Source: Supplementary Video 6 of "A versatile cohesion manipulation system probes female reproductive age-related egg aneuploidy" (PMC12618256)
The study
The authors engineered mice in which the endogenous meiotic cohesin subunit REC8, part of the complex that holds sister chromatids together, carries a FKBP12(F36V)-mClover3 tag. The small molecule dTAG-13 targets the tagged protein for degradation by the proteasome. They use this in live oocytes and eggs to study chromosome cohesion and how it relates to maternal ageing.

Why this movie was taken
It is the treated example of a pair; Supplementary Video 5 is the DMSO control. It shows one live metaphase II-arrested egg, matured in vitro from an oocyte of a young homozygous REC8-FKBP12(F36V)-mClover3 female and treated with dTAG-13 (3 µM in the methods). Grey is H2B-mScarlet, which labels the chromosomes; REC8 itself is not shown. Single panel, confocal, from z stacks about 40 µm thick with sections 1.5 µm apart (whether frames are projections is not stated). The printed clock runs from 0 to 200 min over 41 frames, about 5 min apart (the methods say 6 min); 0 min is the start of imaging. Scale bar 10 µm.

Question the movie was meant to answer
Does the arrangement or position of the chromosomes in the egg change over time in dTAG-13, and if so, when and how?

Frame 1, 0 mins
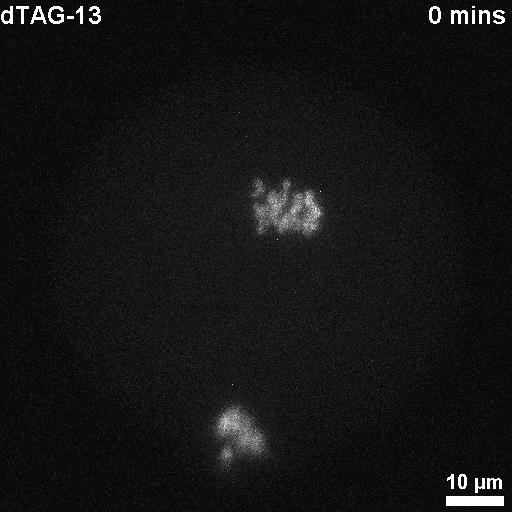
This is a mouse egg arrested at metaphase II, holding its chromosomes on a spindle until fertilisation. Each chromosome is a pair of sister chromatids. From other work, separase removes REC8 cohesin from the arms at anaphase I, while shugoshin-PP2A protects it near the centromeres. That remaining cohesin resists microtubules pulling sister kinetochores toward opposite poles, and the resulting tension stabilises alignment. Normally APC/C inhibition keeps separase off until sperm entry. Here dTAG-13 bypasses that control: it links tagged REC8 to an E3 ubiquitin ligase for proteasomal destruction, testing whether REC8 alone holds the sisters together during arrest.

At the start of imaging the egg still keeps its chromosomes in one compact group about 12 µm long, with no stray chromatids or separated sets. H2B resolves rods side by side, mostly running across the group's long axis. They are probably sister pairs stretched along the unlabelled spindle, joined near their centromeres, as expected for telocentric mouse chromosomes. So alignment looks essentially intact, although a few ends project and REC8 loss cannot be judged without its signal. The second chromatin mass, at the egg's far edge, is most likely in the first polar body, evidence that meiosis I was completed.

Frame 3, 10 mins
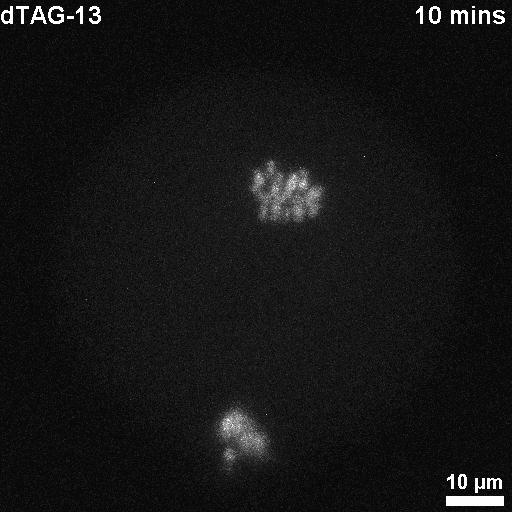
The egg still holds its chromosomes together as one group, but the whole set is now being displaced and its internal order may be loosening. Between 5 and 10 min the group moves about 2.5 µm away from the polar body, roughly along the presumed spindle axis. The polar-body chromatin stays put, so simple drift of the egg is unlikely. Because the chromosomes travel together, the spindle as a whole has probably shifted or tilted, although microtubules and cortical actin are unlabelled.

Within the group, H2B now partly resolves into two ranks of short pieces with dimmer chromatin between them, and the set is slightly broader along the spindle axis. Spindle pulling on sisters with weakened centromeric cohesion could produce this. A tilted plate or a different optical plane could look the same, and chromatin still bridges the ranks. I would call this a possible first sign of sister separation, to be confirmed if the ranks part further.

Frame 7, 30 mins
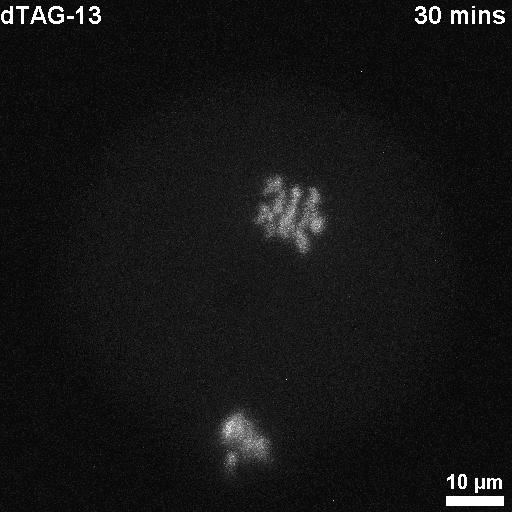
The egg's metaphase plate is now losing its order, which could mean that REC8 no longer ties some sisters together, but it is not proof. The chromosome set lengthens along the presumed spindle axis from about 11 to 14 µm, mostly between 15 and 25 min, while its width stays near 13 µm. Gaps open between chromosomes, and by 20 min two short bodies, plausibly single chromatids, lie nearly free on the side away from the polar body. Projecting pieces then change within minutes, and by 30 min one protrudes toward the polar body. Some long rods remain, either intact pairs or overlapping chromatids.

The DMSO-treated egg of this pair also loosens between 10 and 25 min, with a piece briefly apart, so this much disorder can arise with no degrader present.

The suspected two ranks have not parted into two sets as in anaphase, so that hint of synchronous separation now looks weaker. Possibly sisters that lose cohesion also lose tension, and Aurora kinases release their kinetochores, letting them reattach and shuttle. The whole group also drifts about 4 µm back toward the nearly stationary polar body, reversing its earlier shift.

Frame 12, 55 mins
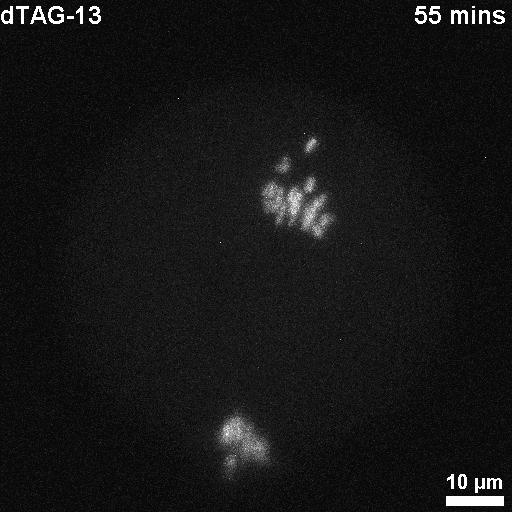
The egg now loses chromosomes from the plate piecemeal, as expected if some sisters are no longer tied together and only one pole pulls on them. By 35 min a small chromatin body has left the group on the side away from the polar body. It resolves into two short pieces by 40 min, which drift from about 2 to 6 µm apart by 55 min. They could be sisters of one pair coming apart, or two unrelated chromatids. The outer piece lies roughly 11 µm from the plate, plausibly near a spindle pole.

Not every escape lasts. A third piece stands clear on the same side at 40 min and is back against the plate by 45 min, and a small piece is briefly apart on the polar-body side at 50 min. The spindle can therefore recapture and realign loose chromatin within minutes.

Most chromosomes stay together. The main group flattens to about 7 to 8 µm thick by 45 min, then loosens and tilts, with another short piece at its edge at 55 min. This is scattering around a surviving plate, not anaphase: no matching set moves poleward. Remaining rods are either still-cohesed pairs or chromatids held near the equator, perhaps by merotelic attachments or polar ejection forces.

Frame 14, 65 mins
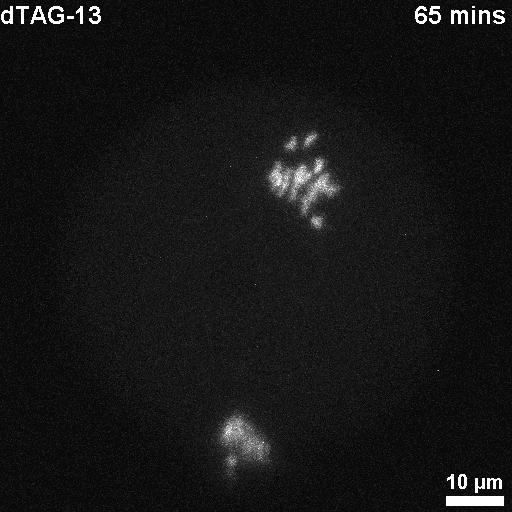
The egg now has loose chromatin on both sides of its disordered plate, as expected if unpaired chromatids can be captured by either spindle pole. By 65 min a short, compact body, plausibly a single chromatid, has separated on the side facing the polar body. At 60 min a piece at almost the same place still belonged to the group's edge. The main group then shifts about 3 to 4 µm away from the polar body and leaves it behind, so it need not have travelled poleward itself.

The two earlier escapees close from about 6 to 3.5 µm apart and now lie side by side, both roughly 7 to 8 µm from the plate centre. Perhaps both are held by the same pole, which argues against sisters being drawn to opposite poles. Their convergence could also reflect a tilting spindle. Most chromosomes remain between these outliers, several as long rods, so separation is still piecemeal.

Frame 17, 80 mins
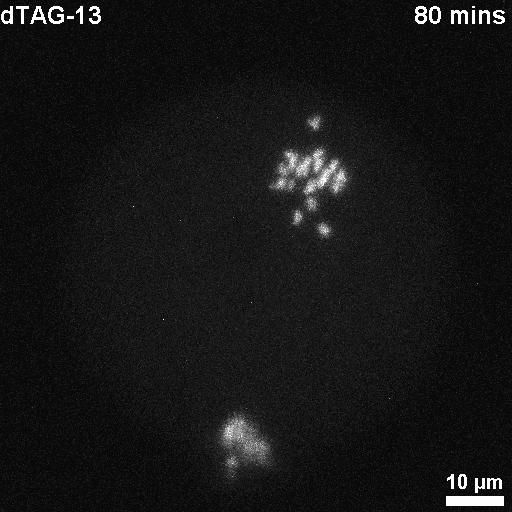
The egg's scattering chromatin now moves both ways along the spindle, as expected if unpaired chromatids repeatedly detach and are recaptured. Of the two escapees on the side away from the polar body, one travels outward to about 9 µm from the plate centre. The other moves back and merges with the plate's edge by 80 min, as does a flank piece that stood clear at 75 min, so the idea that one pole held both escapees looks weaker. Without sister tension, Aurora kinases probably keep destabilising attachments, while polar ejection forces may push chromatids back toward the equator.

On the polar-body side, the lone body is joined by two more: one leaves the plate's edge after 70 min and moves roughly 3 µm farther out, while another sits just off the plate. The total spread, between the centres of the outermost bodies, grows from about 14 to 19 µm. The main group resolves into more numerous, shorter pieces, which suggests further sister separation, although a shift in focus could contribute. A loose plate remains, still without synchronous anaphase.

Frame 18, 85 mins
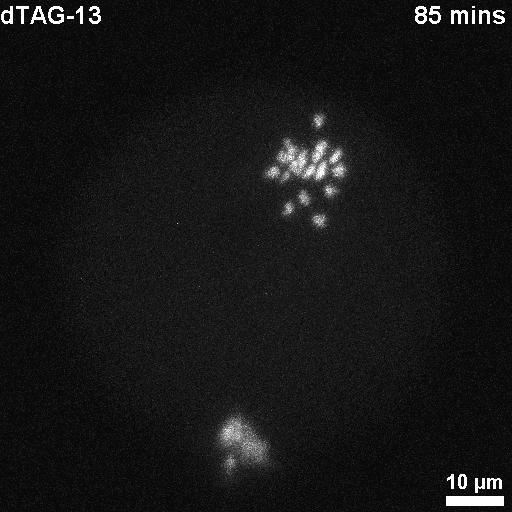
The egg keeps shedding chromatin from its plate, now mostly toward the polar-body side, as expected if individual sister pairs give way one after another. A fourth compact body, plausibly a single chromatid, lies free on that side, just beyond the plate's flank, where a chromosome end projected at 80 min. The plate and the three bodies already loose there shift together by about 1.5 µm away from the polar body, so they probably remain within one moving spindle. The single outlier opposite barely moves, and the total spread stays near 17 to 18 µm.

Within the plate, a rod nearly 6 µm long is no longer seen, and shorter pieces with a gap between them lie near its place. This could be a pair coming apart, though rotation or overlap could also explain it. Only about 16 bodies are resolved, against 20 pairs or 40 chromatids expected, so the four-to-one imbalance may not reflect the whole set.

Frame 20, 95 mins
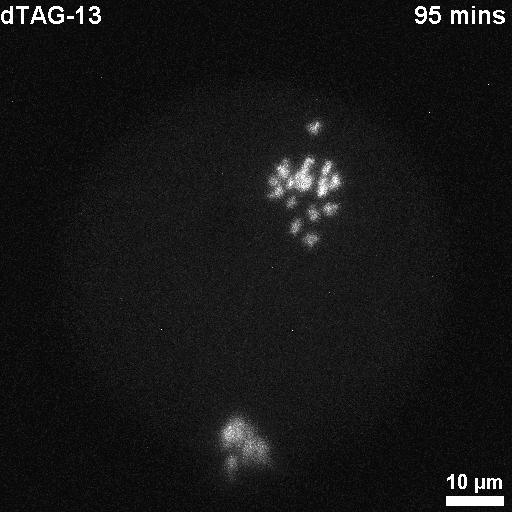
The egg sheds a fifth chromatin body toward the polar body, so cohesion still appears to be failing piece by piece. By 90 min a small, dim piece that had sat at the plate's edge is about 2 µm farther out, more than the plate itself moved. It stays apart at 95 min, plausibly a single chromatid captured mainly by the pole on that side. On the opposite side, a short piece appears detached at 90 min but is back against the plate at 95 min, so some chromatin probably still moves back toward the equator.

The plate and its five loose neighbours then shift together, about 2.5 to 3 µm in total toward the stationary polar body and mostly after 90 min, consistent with the spindle moving as a unit. The opposite outlier follows only about 1 µm, perhaps because it is weakly attached, so total spread reaches about 19 µm. Within the plate, gaps now separate three loose clusters, though overlap could hide chromatids. No matching sets part, so this remains scattering, not anaphase.

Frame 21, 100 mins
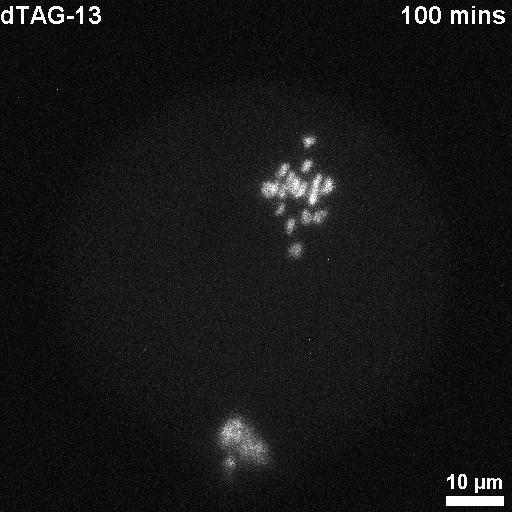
The egg now releases another chromatin body from its plate, this time on the side away from the polar body, consistent with continued loss of cohesion one pair at a time. At 95 min this short piece formed the projecting end of a rod joined to the central cluster, and by 100 min a clear gap separates them. It may be one chromatid freed from its sister, although its former neighbour could simply have overlapped it. The plate shifts about 1.5 to 2 µm, partly toward the polar body, while this piece barely follows, so it was left behind as much as pulled poleward.

The older outlier beyond it moves about 2.5 to 3 µm in the same direction, faster than the plate and so closing on it, and the idea of weak attachment to the spindle now looks less likely. The five bodies facing the polar body remain loose or just off the plate, and the outermost moves about 3 µm toward the polar body, so it has begun to travel on its own. A rod about 5 µm long persists within the plate, perhaps a still-cohesed pair, and total spread stays near 19 µm.

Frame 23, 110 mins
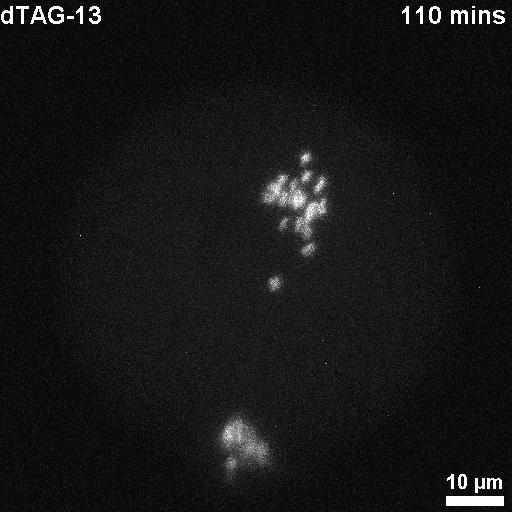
The egg's loose chromatin now scatters faster toward the polar body, with single bodies making rapid runs, as expected for chromatids held by one pole with no sister pulling back. The outermost body advances about 5 µm between 105 and 110 min while the plate moves only about 1 µm, so it has travelled on its own. It ends roughly 15 µm from the plate, plausibly at or beyond the spindle pole. A second body also ends about 4 µm farther out than its likely starting place, although the crowding makes it hard to trace. Total spread rises from 19 to about 22 µm.

The 5 µm rod I took for a surviving pair now appears as two pieces, whose centres move from about 3.5 to 5 µm apart, roughly along the spindle axis. That fits sisters separating, though overlapping chromatids could mimic it. The short piece freed at 100 min touched the plate again at 105 min, then reappeared apart, so the scattering remains partly reversible and uncoordinated, unlike anaphase.

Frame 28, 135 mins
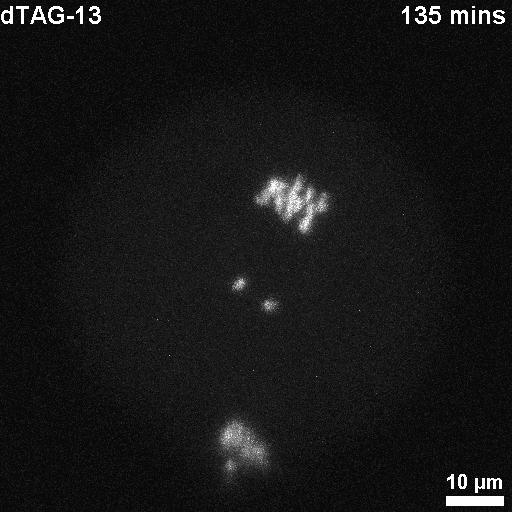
The egg now regathers most of its scattered chromatin into an ordered plate while two bodies leave it, so the system is sorting its chromosomes rather than only dispersing them. Several loose pieces rejoin the group by 115 min, and the outlier on the side away from the polar body is back at the plate's edge between 125 and 135 min. Rods now lie side by side across a group about 12 to 13 µm long.

Return to the plate does not show that these pieces were intact pairs. In other mouse metaphase II eggs, single chromatids either oscillate between the poles or sit stably in the plate (PMC11442388), and with partly degraded REC8 about 62% of misaligned chromatids realign within 3 h (PMC9858517). Here they may have congressed through merotelic attachments and polar ejection forces. Misaligned intact pairs remain possible too, since the DMSO-treated egg of this pair also regathers a few loose pieces by 110 min.

Toward the polar body, the inner body travels about 12 µm, overtaking its neighbour, which moves about 6 µm mostly sideways. Both end roughly 17 to 19 µm from the plate, probably beyond the spindle pole, where recapture is less likely.

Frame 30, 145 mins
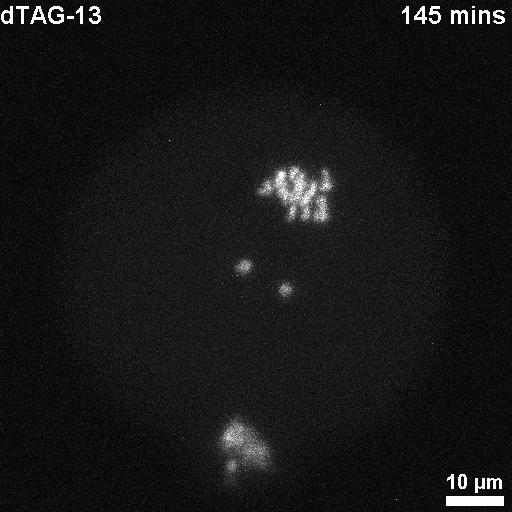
The egg's regathered plate loosens again, so its order was transient, as expected if many chromatids lack a sister to hold them at the equator. By 140 min a gap opens through the flank where long rods had stood, leaving pieces toward each presumed pole; by 145 min they lie almost end to end. Three short pieces, about 3 µm each, now line the side facing the polar body, and a small piece separates at the opposite flank. These could be sisters no longer joined, probably held near the equator by merotelic attachments or polar ejection forces. The set also appears rotated, which could expose intact pairs differently, and no anaphase follows.

The two distant bodies move about 3 to 4 µm, largely away from the polar body, while the plate moves about 2 µm the same way, so they end about 1 to 1.5 µm closer to it. They remain isolated, but perhaps still connected to the spindle, or carried by cytoplasmic flow.

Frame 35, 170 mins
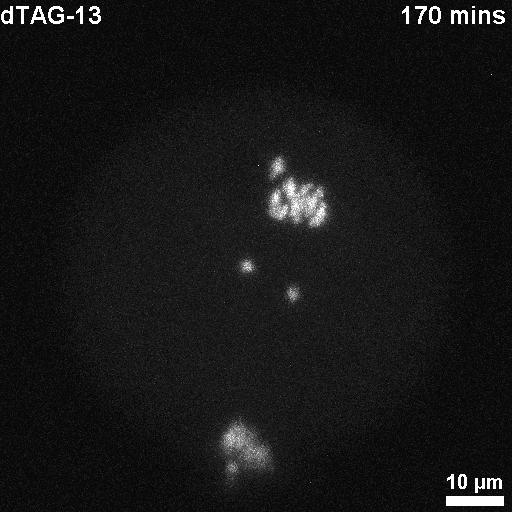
The egg draws its loosened plate together again but loses another chromatin body from it, so capture and escape continue under metaphase arrest. By 150 min the short pieces facing the polar body and the separated flank piece are back within a more continuous group, although the flank piece is apart again at 155 min. Such quick reversal does not tell freed sisters from misaligned pairs, since both can return to the plate; rotation could also contribute.

By 165 min a body about 4 µm long projects on the side away from the polar body, and by 170 min a clear gap separates it, with its centre about 7 µm from the plate's. It may be the flank piece, gone from its old place, reoriented toward that pole. H2B cannot show whether it is one chromatid or an intact pair.

The two distant bodies move 2 to 3 µm away from the polar body by 155 min. The one nearer the plate then holds still and returns about 3 µm between 165 and 170 min, while the other drifts back about 1 µm by 160 min and about 1 µm more by 170 min. The shared outward move could reflect cytoplasmic flow or a moving spindle pole, but the unequal returns suggest that each is also moved on its own. Neither rejoins the plate.

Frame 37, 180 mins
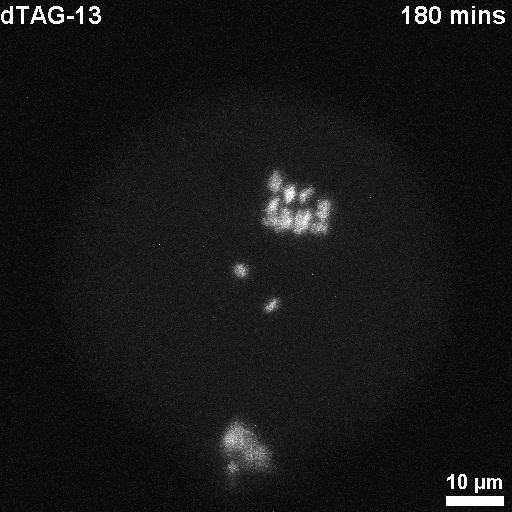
The egg's plate loosens again after tightening at 150 min, now along its side away from the polar body, as expected if unpaired chromatids or poorly attached pairs shuttle near the equator. By 175 min one short piece stands clear there. By 180 min it has moved back about 2 µm but is still apart, and a neighbour, joined to the group at 175 min, has separated too. With the earlier outlier, they form a row of three facing a larger, gapped group. That imbalance and the return movement argue against anaphase, although H2B cannot tell chromatids from intact pairs.

The main group shifts about 1 to 1.5 µm toward the polar body and the outlier about 2.5 µm, so the outlier nearly rejoins and its escape at 170 min looks reversible.

Of the two distant bodies, one travels about 4 µm, mostly sideways, and turns its long axis, while the other moves only about 1.5 µm. This weakens the shared-carrier idea; each probably moves through its own microtubule contacts or local flow.

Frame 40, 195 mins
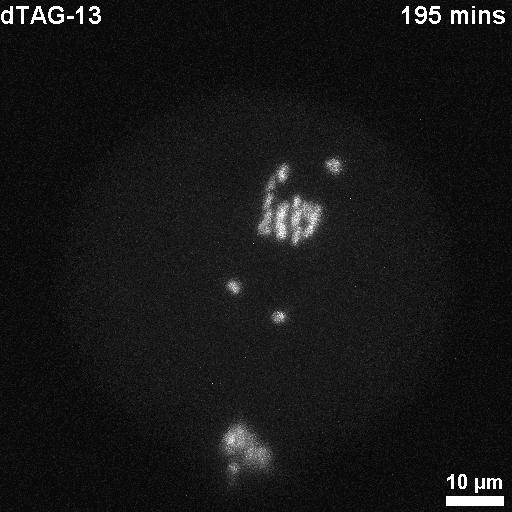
The egg tightens its plate again while another chromatin body makes a one-way run away from the polar body, so congression and escape still coexist under metaphase arrest. The body starts as a short piece at the plate's flank, projects by 185 min, is clear by 190 min and continues outward. It covers about 7 µm in 15 min and ends roughly 12 µm from the plate's centre. The plate shifts only 1 to 2 µm the other way, so this chromatin was probably pulled by one pole with little opposing force, as expected for a single chromatid. Meanwhile the two distant bodies move 2 to 3 µm farther toward the polar body, so chromatin now lies far beyond both faces of the plate.

Two of the three pieces in the earlier row merge back among long rods lying side by side along the presumed spindle axis. Those rods may be surviving pairs or chromatids aligned end to end.

The older outlier did not rejoin as I suggested: it stands clear at 190 min, then a thin, uneven chromatin strand links it to the plate. This could be chromatids in a row or a stretched pair. With bodies beyond both faces but no matching sets, this remains scattering, not anaphase.

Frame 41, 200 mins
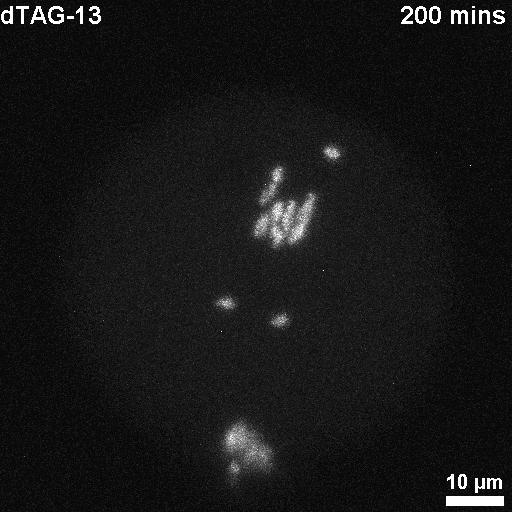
The egg ends the movie with chromatin still separating without anaphase, as expected if unpaired chromatids follow whichever pole holds them. The recent runaway moves about 2 µm farther, to roughly 14 µm from the plate's centre. Toward the polar body, one distant body moves about 3 µm outward and the other less than 1 µm, so the total spread reaches about 32 µm.

The strand seen at 195 min now parts near the plate, leaving a two-lobed rod about 6 µm long. This weakens the idea that one stretched pair spanned the gap; the rod could be an intact pair or two chromatids in line. The plate's rods have tilted, perhaps with the spindle, and some now resolve as short pieces beside one long rod.

Over 200 min, the plate loosens within about 25 min, sheds chromatin from about 35 min and partly regathers repeatedly. This fits failing cohesion, though H2B alone cannot confirm REC8 loss or identify each piece.

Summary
In a metaphase II egg, REC8 cohesin near the centromeres normally joins sister chromatids, so opposing pulls on their kinetochores create tension that stabilises attachment. dTAG-13 is designed to remove REC8 without triggering separase, so chromatids should come loose while the spindle stays arrested.

At 0 min this egg holds its chromosomes in one compact plate. The plate loosens by about 25 min and sheds its first body from about 35 min. Some loose pieces return within minutes. Loose bodies lie on both sides by 65 min, and at least seven surround the plate at 100 min. Single bodies run quickly toward the polar-body side at about 105 to 110 min. Most chromatin then regathers by 135 min, leaving two bodies stranded 17 to 19 µm away. The plate loosens and tightens again, and another body runs outward on the opposite side from about 185 min. By 200 min chromatin spans about 32 µm. No two matching sets ever part, so this is repeated escape and recapture rather than anaphase.

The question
Yes, the arrangement changes, and the movie shows this clearly. One plate at 0 min is loosened at 25 min, sheds chromatin from 35 min, has outliers on both sides at 65 min and is widely scattered at 100 to 110 min. It partly regathers by 135 min, loosens at 145 min and keeps distant bodies at 200 min. The plate also moves about 9 µm, mostly away from the polar body, by 85 min, and ends within about 2 µm of its start.

The paired DMSO egg (Video 5) shows which part matters. It too loosens and sheds two or three pieces at about 65 to 105 min, with its set briefly reaching 20 µm across, but every piece is back by 110 min and the set stays near 12 to 14 µm afterwards. A second DMSO egg (Video 9) sheds none in 300 min. What sets the treated egg apart is the number of loose bodies, their distance, and their failure to return. A second dTAG-13 egg (Video 11) also strands bodies about 17 µm away.

The cause is only partly answered. Persistent scattering fits REC8 loss, but REC8 is unseen, and H2B cannot distinguish chromatids from pairs: the loose bodies here are about as long as those in the DMSO egg, near 2.5 to 3 µm.

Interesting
First, most chromatin regathers between 115 and 135 min. This need not mean that cohesion survives: single chromatids in other mouse metaphase II eggs oscillate between the poles or sit stably in the plate (PMC11442388), and with partly degraded REC8 about 62% of misaligned chromatids realign within 3 h (PMC9858517). The regathering is clear; whether chromatids or surviving pairs do it is uncertain. Kinetochore and tubulin labels with REC8-mClover3, plus Aurora B/C or chromokinesin inhibition, would test this.

Second, escape is uneven: five bodies face the polar body by 95 min, and two remain stranded there. The poles may differ in capture strength, or these bodies may have left the spindle. A general bias is unlikely, since the second dTAG-13 egg strands one body on each side and this egg's last runaway goes the other way. Confidence is high for the stranding and low for its cause. Many eggs tracked in 3D with labelled poles would tell.

Third, the plate lies about 40 µm from the polar body, reaches about 50 µm at 85 min and then returns. Its spindle may be poorly anchored, or sit at the cortex above or below. REC8 loss is probably not the reason, because the paired DMSO plate wanders about 7 µm relative to its own polar body. The movement is fairly certain, the anchoring a guess. Actin and tubulin imaging in treated and control eggs would test it.

